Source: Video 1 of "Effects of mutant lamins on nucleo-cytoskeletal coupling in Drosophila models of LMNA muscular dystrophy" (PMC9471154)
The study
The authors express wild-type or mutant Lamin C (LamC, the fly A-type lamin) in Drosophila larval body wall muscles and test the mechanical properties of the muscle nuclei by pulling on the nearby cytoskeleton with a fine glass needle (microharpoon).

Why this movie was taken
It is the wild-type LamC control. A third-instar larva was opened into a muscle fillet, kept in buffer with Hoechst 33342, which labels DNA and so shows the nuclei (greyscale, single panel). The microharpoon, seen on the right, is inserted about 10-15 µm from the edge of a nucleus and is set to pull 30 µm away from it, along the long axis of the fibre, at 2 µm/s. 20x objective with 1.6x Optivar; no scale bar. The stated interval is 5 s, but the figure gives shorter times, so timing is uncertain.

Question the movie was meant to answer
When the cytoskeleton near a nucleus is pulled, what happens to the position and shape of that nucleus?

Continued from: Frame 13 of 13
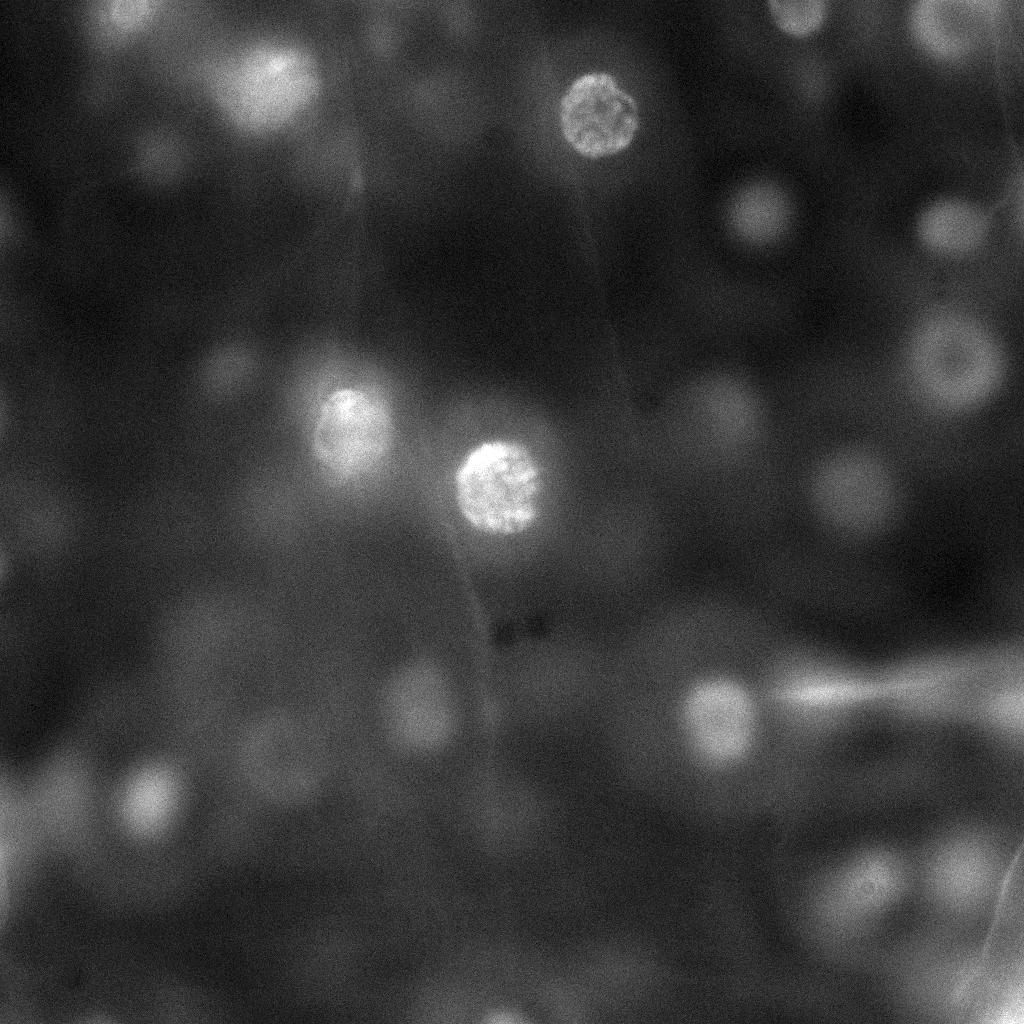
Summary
The larval muscle fibre holds its nuclei in a cytoskeleton that can transmit force to them, probably partly through LINC complexes joined to the lamina. At the stated 5 s interval, the nearest nucleus rested through frame 3 (0-10 s). The needle loaded the network from just after frame 3 until about frame 7 (30 s). Its steady stretch covered about a third of the total travel per frame, which fits a 30 µm pull at 2 µm/s and so supports that interval, without proving it.

The nucleus followed by about two-thirds of its diameter, roughly 40% of the tip's travel, its share rising from about a fifth to just over half as the pull proceeded. Most distant nuclei shifted by only a few percent of a diameter. The oval neighbour's row moved more, together and out of step with the needle. Frames 7-9 (30-40 s) showed a near-static hold, lasting through frame 10. After release, seen by frame 11 (50 s), the network recoiled and then crept back, reaching about 70% recovery by frame 13 (60 s). This suggests a viscoelastic network with some remaining displacement.

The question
Pulling the cytoskeleton carried the nucleus along the pull and stretched it modestly. From frame 1 to frame 7 it moved about two-thirds of a diameter, lengthened 7-8% and narrowed about 7%, well above the scatter of under 1% at rest. The stretch was lopsided: the edge facing the needle was drawn into a blunt corner, about 15% farther from the nuclear centre. It held through frame 10 and mostly vanished on release; by frame 13 the length was within about 1% of baseline. Frames 1, 5, 7 and 9 show displacement and hold, and 11 and 13 show return.

The movie answers clearly for this one nucleus's position and for its outline in the image plane; height is unseen. It shows mechanical coupling but cannot identify LINC complexes or assign the nucleus's resistance to wild-type LamC. In the same study's L74R movie, one nucleus lengthened more, roughly 15-25%, which fits a role for LamC, but one nucleus per genotype needs replicates.

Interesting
1. The nucleus moved almost parallel to the fibre, although the tip lay diagonally from it, yet its stretched corner pointed at the tip (frames 1-7). Longitudinal myofibrils may guide displacement while local attachments set the direction of strain, or the whole cytoplasm may translate with the needle. The directions are clear and the cause uncertain. Pulling across the fibre with labelled actin or microtubules would test this.

2. The oval neighbour advanced during the hold (frames 8-9), when the target was nearly still, then slipped partly back. Nuclei along most of its strip jumped together, as they also did around frames 4-5. This favours contraction or slip of a separate fibre over strain spreading from the needle. The shared movement is clear, its cause is not. A membrane label, calcium imaging and blocked contraction would separate these.

3. The needle-side notch persisted through loading and recovery, just beside the corner that was drawn out. It may be a stable envelope indentation, or a DNA-poor nucleolus at the edge that Hoechst leaves dark. Its persistence is fairly certain, its identity is not. Lamin and fibrillarin labels, imaged in three dimensions, would distinguish them.

